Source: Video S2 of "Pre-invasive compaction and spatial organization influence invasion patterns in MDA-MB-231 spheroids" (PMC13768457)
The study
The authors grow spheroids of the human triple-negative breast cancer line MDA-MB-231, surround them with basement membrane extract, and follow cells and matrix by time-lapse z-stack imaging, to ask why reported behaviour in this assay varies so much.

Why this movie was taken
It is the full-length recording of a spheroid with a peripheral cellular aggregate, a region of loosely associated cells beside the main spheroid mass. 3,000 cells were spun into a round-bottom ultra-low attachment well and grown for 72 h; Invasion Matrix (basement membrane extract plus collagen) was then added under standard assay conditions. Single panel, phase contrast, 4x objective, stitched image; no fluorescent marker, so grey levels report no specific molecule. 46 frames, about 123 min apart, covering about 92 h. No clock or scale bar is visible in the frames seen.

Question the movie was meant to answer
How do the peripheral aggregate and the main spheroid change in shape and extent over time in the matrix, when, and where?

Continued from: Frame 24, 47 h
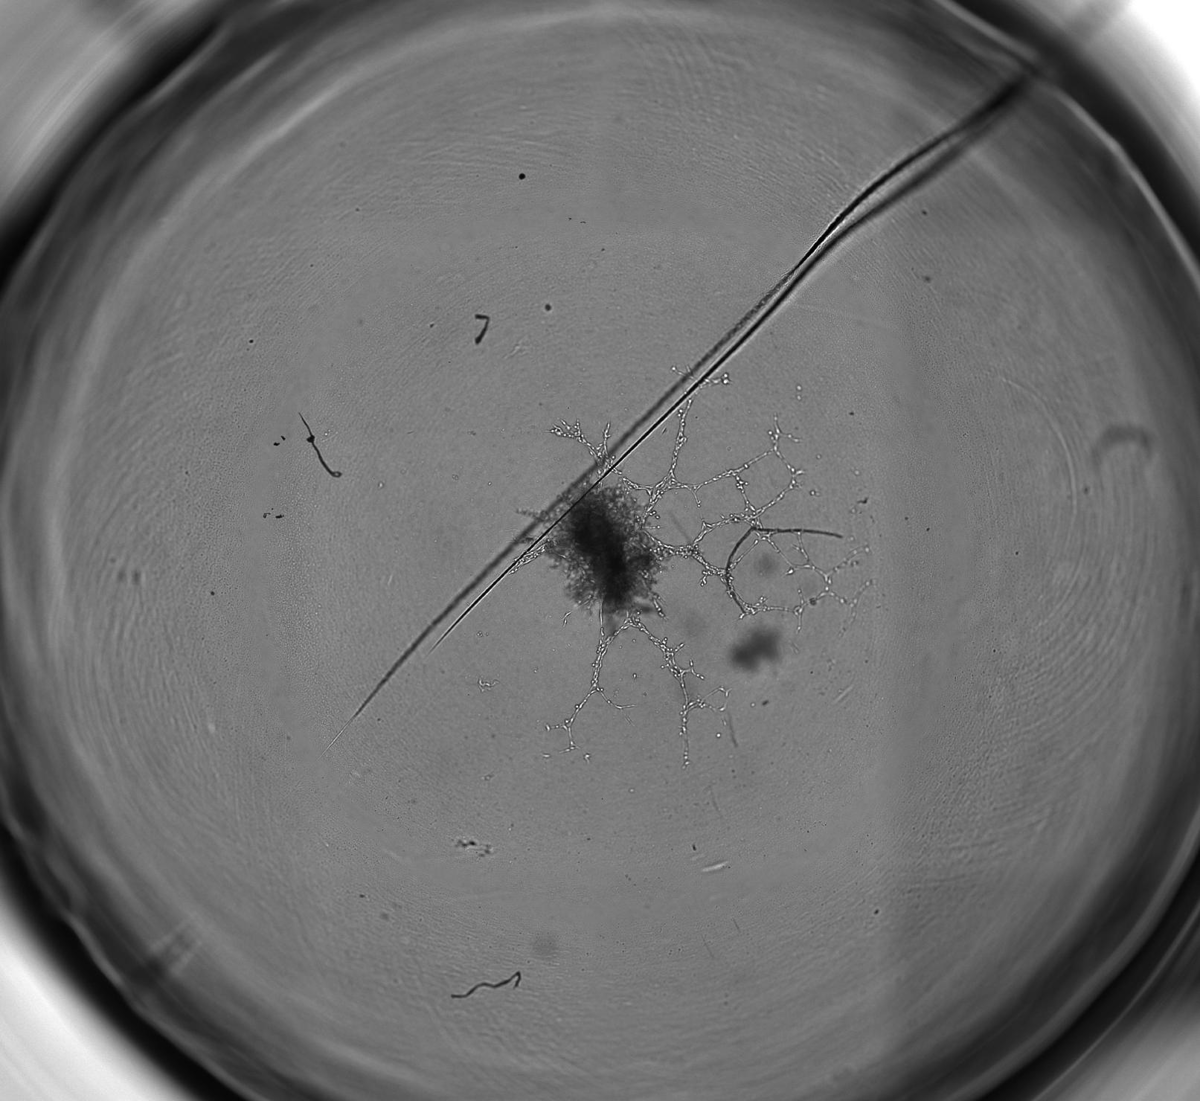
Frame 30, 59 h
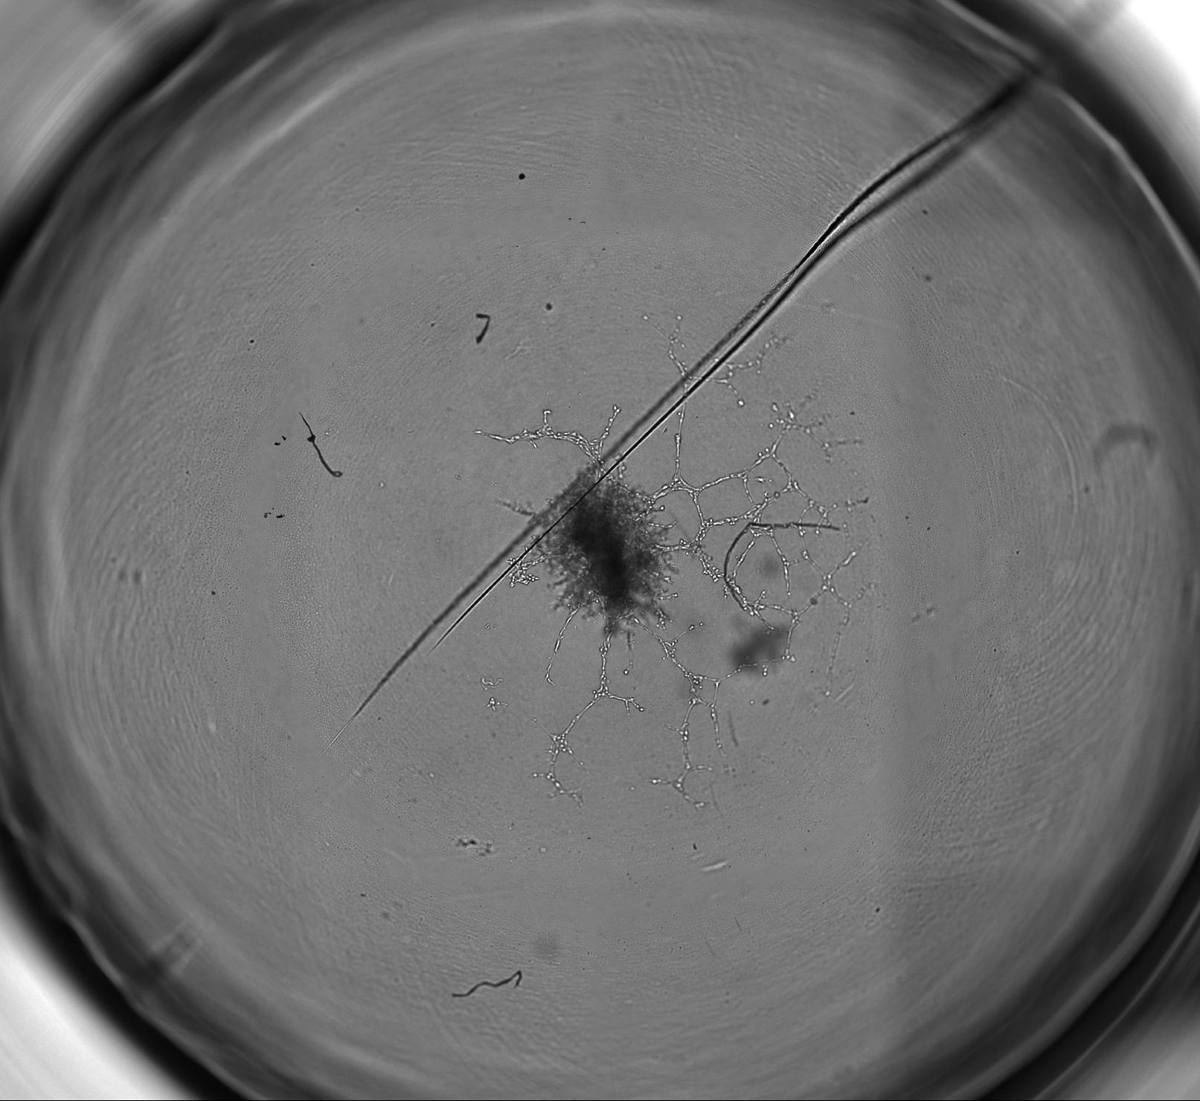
Invasion is now becoming more even around the cell mass: the aggregate's outermost front beyond the fibre has almost stopped gaining distance, while other sides keep lengthening, including the network's branch toward the long line. At the front, cells add branches sideways and thread new chains across the space inside the curved fibre. Possible reasons are fewer cells feeding long strands, weaker chemical gradients, or tension holding leaders back. A faint pair of objects well ahead by 57–59 h could be detached cells or cells entering focus.

Across the long line, the main strand from the spheroid's far end roughly doubles its reach, and cells of the aggregate's network branch on the other side too. The two strand groups at the opposite end advance by about a quarter. A side branch from one meets or nearly meets the aggregate's network near the out-of-focus clump, so the two invasion fields are converging.

A thin strand from the other group runs out sideways by 55–57 h beside a small inert particle, and at 59 h its leading cells form a compact clump beyond a gap. The particle keeps its shape but has shifted about a cell's width toward the spheroid, as the fibre has from its own side, so matrix is probably being pulled inward from several directions. The spheroid's fringe is spikier around its persistent core, and the aggregate's dense lump is sinking into it.

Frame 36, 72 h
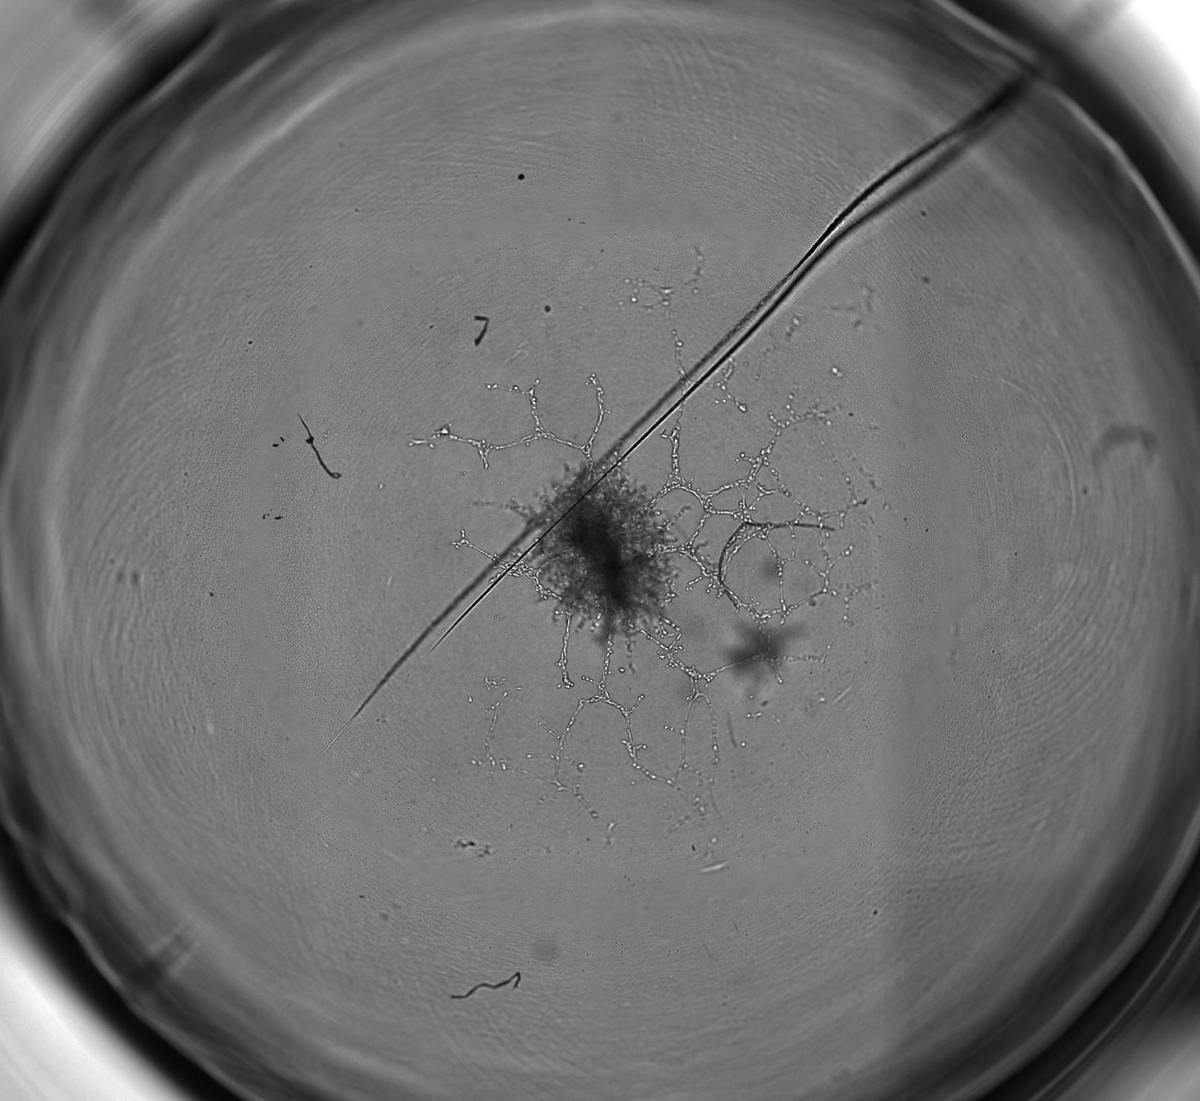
The invasion is now both expanding and knitting together, with most new distance gained away from the aggregate's original leading side. That front still barely advances; its cells thicken inner strands and complete a ring of chains beside the curved fibre. One outer chain there fades, through retraction, dispersal or a change of focus. Across the long line, the main spheroid's strand lengthens by over half and branches, a second sharp strand crosses from about 65 h, and the aggregate's network gains new outposts. Migration into less occupied matrix probably drives this, with division helping to supply cells.

At the opposite end, a side branch grows down between the two strand groups until they nearly join. The clump of leading cells beside the small inert particle spreads into chains, some reaching back toward the spheroid and others outward. The particle itself keeps its shape and has been carried about two cell widths toward the spheroid, and the curved fibre has moved five to six cell widths inward from its own side, so cells continue to draw matrix in while they travel out.

The out-of-focus clump becomes star-shaped with processes, so it probably contains living, invading cells at another depth. The spheroid's fringe broadens around its core, which still has not dispersed.

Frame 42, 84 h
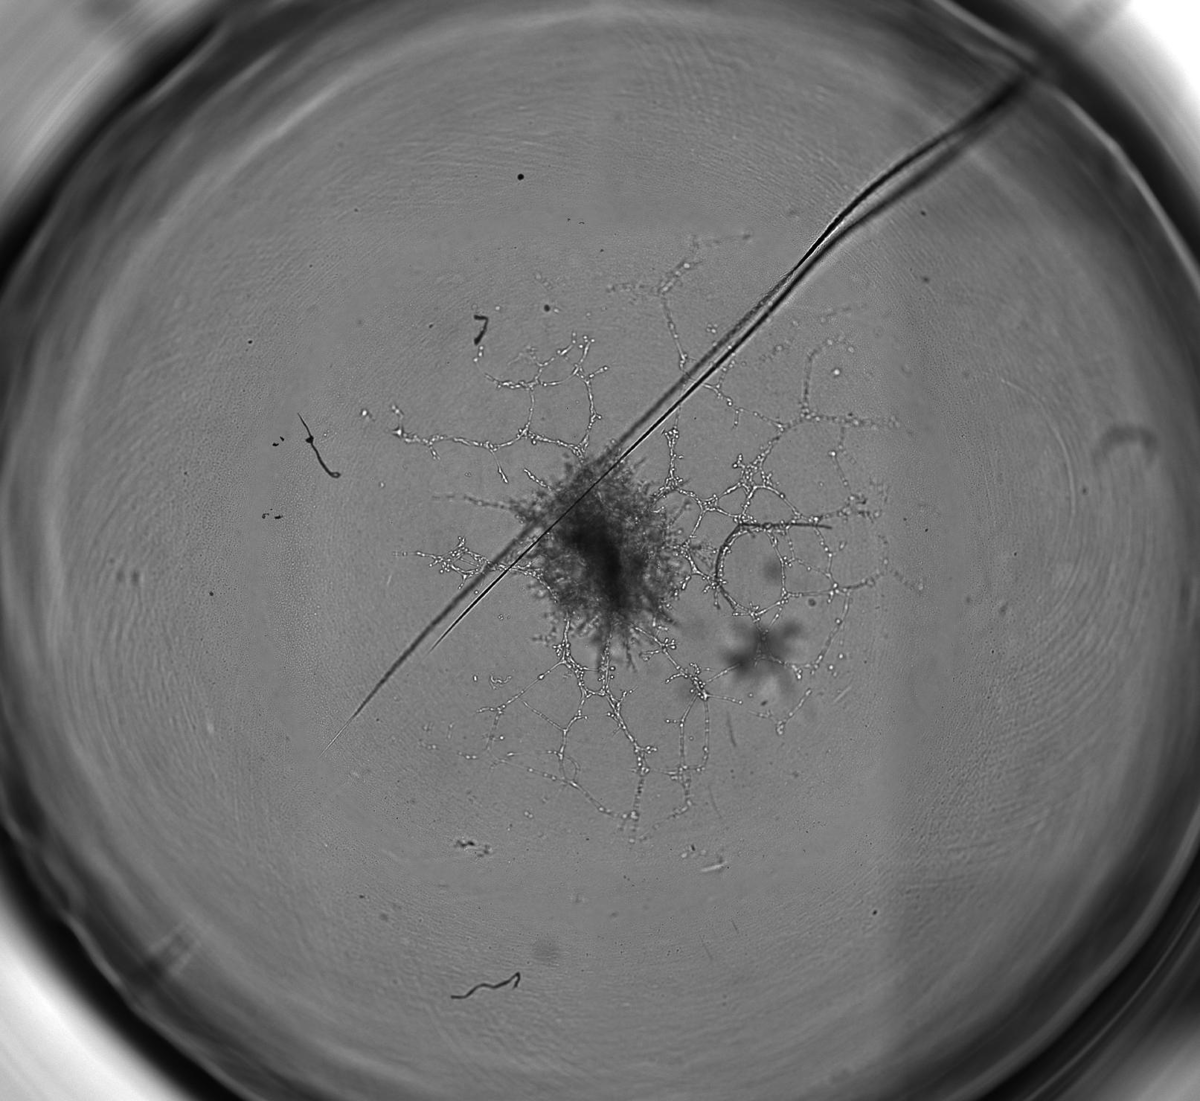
The invading cells are remodelling their network as much as extending it. At the spheroid's end near the original aggregate, the outer limit hardly moves. A free strand instead joins its neighbour's junction by about 78–80 h, and farther out chains close a large mesh. Cells gather in a knot where this field meets the aggregate's network, perhaps because fibres pulled from several directions converge there.

The aggregate's network has resumed a modest advance after its plateau, so the plateau was not a fixed limit. Its cells send a long branch outward and form a new arc around the out-of-focus clump, whose blunt processes have grown. Across the long line, branches of the main strand nearly enclose a mesh, and the aggregate's scattered outposts become a chain.

The spheroid's fringe keeps widening around its dense core. Proliferation, by this time probably substantial, could replace cells exported into the strands, but loosening of the outer layers would also widen it.

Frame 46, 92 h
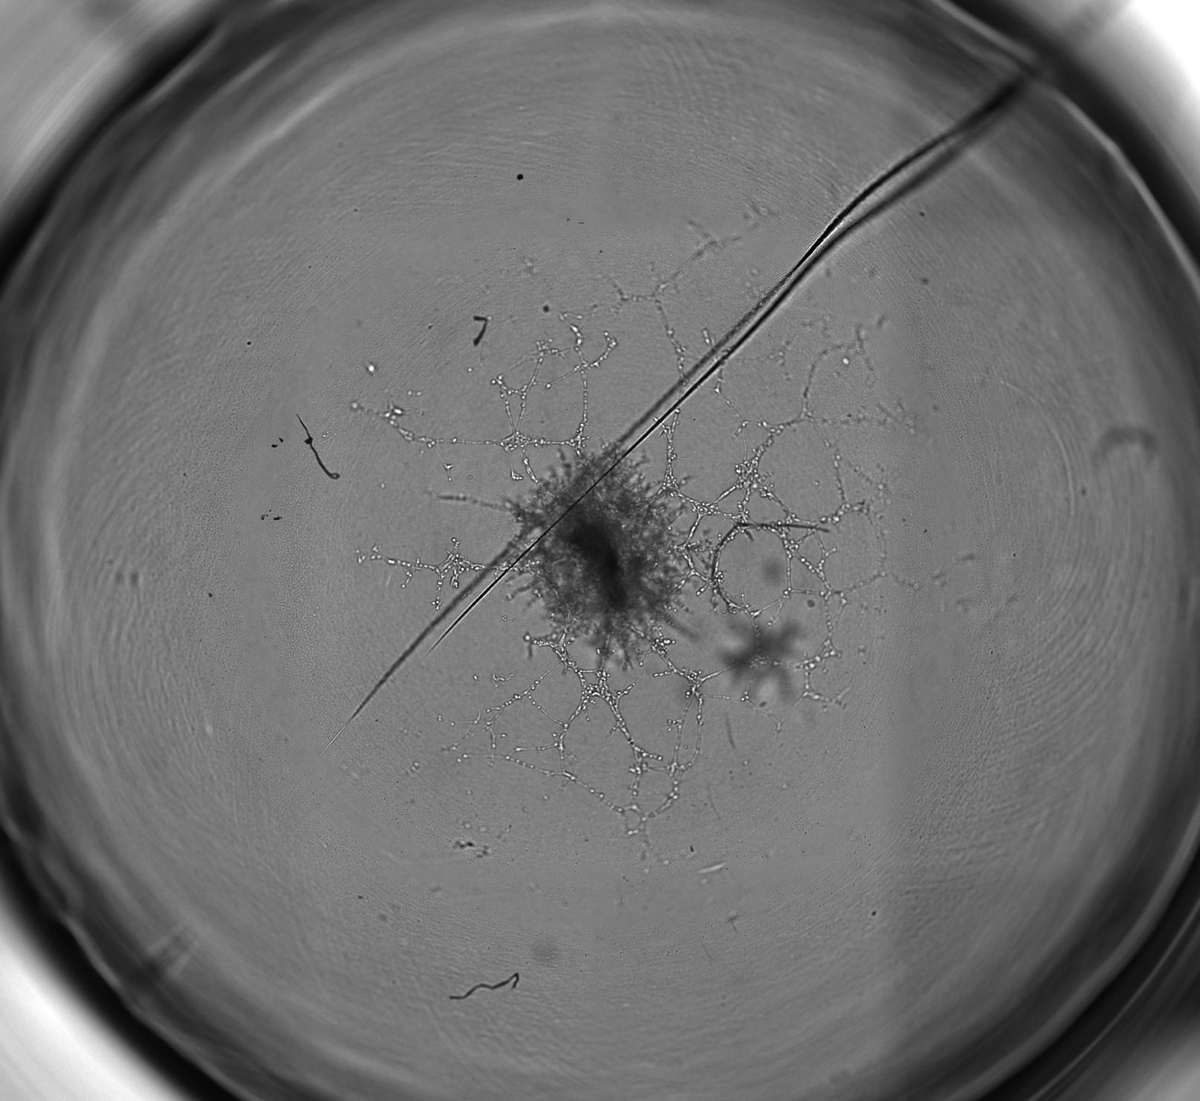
At the end of the recording, the cells are still invading, but the gain is uneven and existing chains keep being rebuilt. Across the long line, the main spheroid's second strand grows by about 40% and branches while an open mesh in it closes into a dense bundle; the main strand's tip creeps onward, and its side branch approaches the aggregate's lengthening outpost chain. The aggregate's front also advances: a few tip cells appear beyond a gap from 86 h and move farther out, probably detaching, although faint links suggest that some may still be joined. In its network a branch arcs back toward its parent strand, nearly closing a mesh, and the arc around the out-of-focus clump has broken at its outermost point. Below the spheroid's other end, chains pull inward and close small rings while the limit barely moves, consistent with tension between joined strands.

The matrix itself has been drawn in. The curved fibre ends about seven cell widths nearer the spheroid and the inert particle on another side about five, far beyond the drift of distant debris.

Overall, the loose aggregate tightened and invaded first, and the main spheroid followed about 8 h later. Its opaque core persists, so export, and probably division, have not dissolved it by 92 h.

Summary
MDA-MB-231 cells left a weakly cohesive mass as branching multicellular chains, probably by gripping and pulling matrix fibres and following one another along opened tracks. At 0 h all visible cells were rounded. By 2 h the peripheral aggregate had tightened, and it sent out processes first (clear at 4 h, chains at 6 h, branched by 10 h). The main spheroid's first separate strands appeared at about 10–12 h, and its edge became fringed from 16–18 h. By 22 h the aggregate's strands formed meshes. Its core shrank to a dense lump against the spheroid's flank, still visible at 47 h, then sank into the widening fringe. Its network led until about 47 h, then its front stalled through 72 h while other sides caught up, including strands crossing the long line. Between 72 and 92 h cells gained distance across that line and at the aggregate's front, and elsewhere rejoined chains and closed meshes. The dark mass with its fringe roughly tripled in area around an opaque core that persisted. Migration explains the early spread; division probably contributed later.

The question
The aggregate lost about an eighth of its projected area in the first 2 h, then invaded from its free side by 4 h, became a meshed network by 22 h and lost its separate identity between about 47 and 59 h. The main spheroid kept its outline until about 10–12 h, then sent out strands from the end beside the aggregate, and later grew a fringe all round and strands from both ends. By 92 h invasion reached a broadly similar distance on several sides, about two to three original spheroid lengths from the core. The movie answers clearly for early order and place (0, 2, 4, 10 and 22 h), and partly after that (47, 72 and 92 h), because unlabelled cells cannot be traced to either source once the parts merge. One spheroid cannot show that looseness caused the early start.

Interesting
1. The inner chains stay sharp, while the outermost chains fade out of focus and the spheroid's fringe and star-shaped clump are blurred with blunter processes. The chains may run in a thin layer that climbs the well's curved floor, so the aggregate's lead could reflect its depth rather than its cohesion. The authors' z-series of another spheroid likewise separates web-like chains from thicker radial protrusions by focal plane. Moderately sure; test with labelled nuclei, confocal depth and a cell-free gel underlayer.

2. Matrix was drawn toward the spheroid from different sides: the curved fibre by about seven cell widths and a small inert particle by about five, while distant debris barely moved. The fibre moved mainly once cells reached it, whereas particles beside the spheroid crept inward within the first hours. Cells may thereby steer chains together. Fairly sure of the movement, less of the steering; test with embedded beads, collagen reflection imaging and blebbistatin.

3. The aggregate tightened before it sent out strands. Tension could align matrix and so prompt invasion, as proposed for contractile fibrosarcoma spheroids (PMC4791242), or both could simply follow from new adhesion. Low confidence; test by blocking myosin or ROCK only during the first hours, then washing out.

